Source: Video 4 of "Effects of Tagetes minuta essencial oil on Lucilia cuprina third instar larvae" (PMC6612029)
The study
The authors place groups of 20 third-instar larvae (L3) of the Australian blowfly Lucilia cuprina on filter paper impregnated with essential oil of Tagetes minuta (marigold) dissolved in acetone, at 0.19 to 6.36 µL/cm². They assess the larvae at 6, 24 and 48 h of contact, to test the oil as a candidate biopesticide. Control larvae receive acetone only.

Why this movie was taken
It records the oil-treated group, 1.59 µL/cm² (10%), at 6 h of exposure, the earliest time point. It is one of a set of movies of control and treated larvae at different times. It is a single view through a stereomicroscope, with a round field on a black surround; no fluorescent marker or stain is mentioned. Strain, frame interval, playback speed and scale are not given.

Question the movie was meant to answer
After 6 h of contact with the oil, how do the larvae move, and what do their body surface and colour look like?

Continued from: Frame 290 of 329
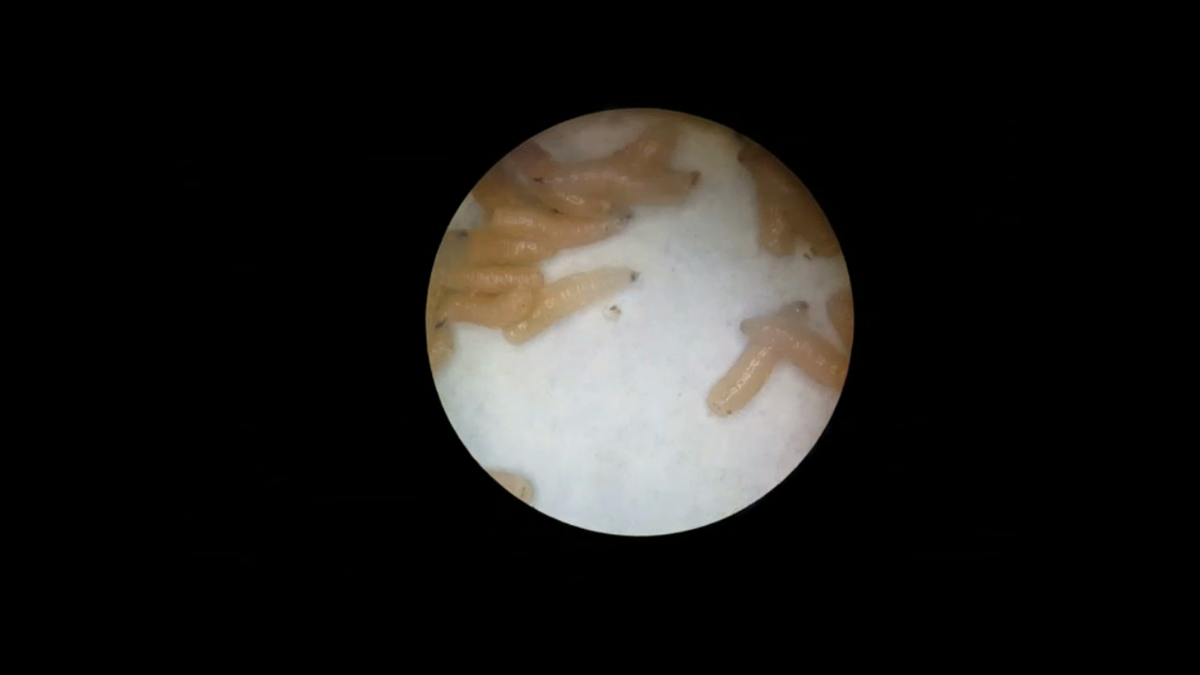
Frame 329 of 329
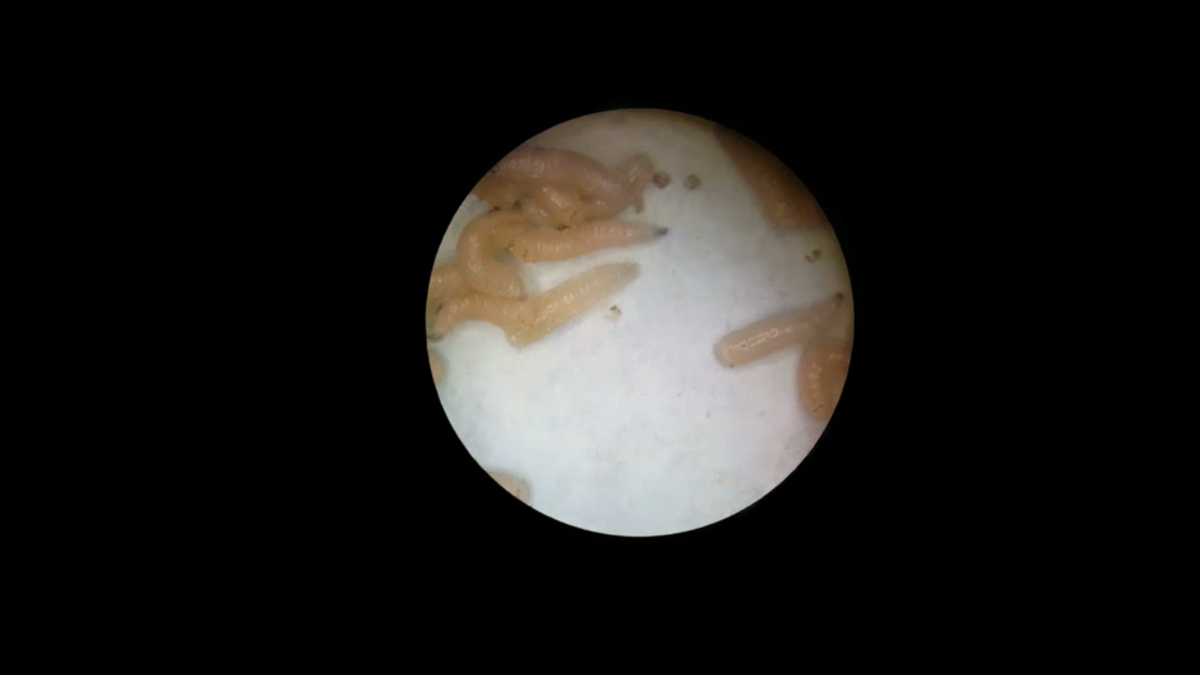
The maggots end the movie still coordinating steering with peristalsis. The right-margin larva lifts its head, withdraws from its perch and bends back toward the margin, bringing a rounded, spotted end, probably its rear, into view. Freed of that load, the cream larva arches, then straightens as its rear swings round and its head reaches the margin: mostly reorientation with some advance. Beside the margin it now looks tan itself, under dimmer and uneven light, so tint here follows place and lighting more than individual identity.

In the heap, a tan larva extends its head and draws its spotted rear after it, gaining about a quarter of a body length. Its neighbour curls into a U, probing downward with its dark-tipped head, while another withdraws its blunt rear toward the left margin. The pale larva at the heap's lower edge sweeps up to touch the tan larva's head, then swings away with its rear fixed, so this is searching without travel.

Overall, 6 h of contact left these larvae motile and turgid, without evident blackening; subtler slowing, irritation or tint changes still need controls.

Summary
A maggot moves as a fluid-filled muscular tube. Body-wall muscles squeeze haemolymph to lengthen or shorten the segments, one-sided contraction bends the body, and the mouth hooks can grip ahead. Nerve-cord circuits known from other fly larvae coordinate these actions.

After 6 h on marigold oil, this machinery still worked in the larvae that could be followed. Flexing and head swings were clear by frame 42, and crawling with net travel by frame 83. At frame 124 some animals thrust and pivoted around a nearly fixed rear. By frames 166 to 207 thrusts again became strides. Between frames 217 and 248 one larva climbed onto a cream neighbour, which still advanced beneath it. Fast head extensions and retractions followed at frames 275 to 290. By frame 329 the climber had come off its neighbour, though they still touched, while others in the heap crawled, curled and probed. The bodies stayed plump throughout. The real frame interval is unknown and many frames between 62 and 201 are repeats, so frame numbers give order, not speed.

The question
The movie answers this partly. The larvae bend, sweep their heads, probe and crawl in short peristaltic strides (frames 83, 166, 207 and 329), with frequent searching around a fixed rear (frames 124 and 288). Their cuticle looks moist, turgid and segmentally folded, without visible collapse or widespread blackening (frames 124, 207 and 329). The dark tips fit mouth hooks, and the small rear spots are probably spiracles.

Movement may nevertheless be reduced. Over 12 frames the larval outline here changes by 0.18 of the larval area, against 0.32 to 0.45 in the paper's movies 1 to 3, which are probably acetone controls by their order, and 0.04 in movie 6, where larvae barely move. A measure of fine surface detail shows a smaller drop, about 20 to 30%. Crowding hides outline changes, and neither the labels nor the frame rates could be confirmed, so slowing is suggested, not proven. For comparison, turmeric-leaf oil at 1.59 µL/cm² reduced motility and changed body colour of the same species by 6 h (PMC6251368).

Tint cannot be judged: single larvae look cream or tan depending on where they lie in an unevenly lit, gradually dimming field.

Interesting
1. Head sweeping often occurs without travel (frames 124, 288 and 329). The oil might irritate sensory organs or upset the switch from searching to crawling, though pausing to sweep the head is normal in fruit-fly larvae (PMC3156121), and larvae in movies 1 to 3 also heap, curl and bend. I am sure of the behaviour, unsure of the cause. Tracking single larvae on oil, acetone and clean paper would compare sweep and stride rates.

2. The same animal changes apparent tint. The right-edge larva is pale on open paper at the start and tan near the heap (frame 166), and the cream larva looks tan by frame 329. Uneven light and nearby bodies are the likely causes; a rapid cuticle response is unlikely because dimmer surroundings accompany both shifts. I am fairly sure of the change. Even lighting with a colour standard, before and after exposure, would test for any real effect of the oil.

3. No dark, food-filled crop is obvious through the cuticle (frames 124 and 207). The larvae may have stopped feeding, which could alter oil uptake by mouth and favour wandering. Confidence is low, because pale food or opaque fat body could hide the crop. Dissection, or dyed food with exposure of feeding and post-feeding larvae, would test it.

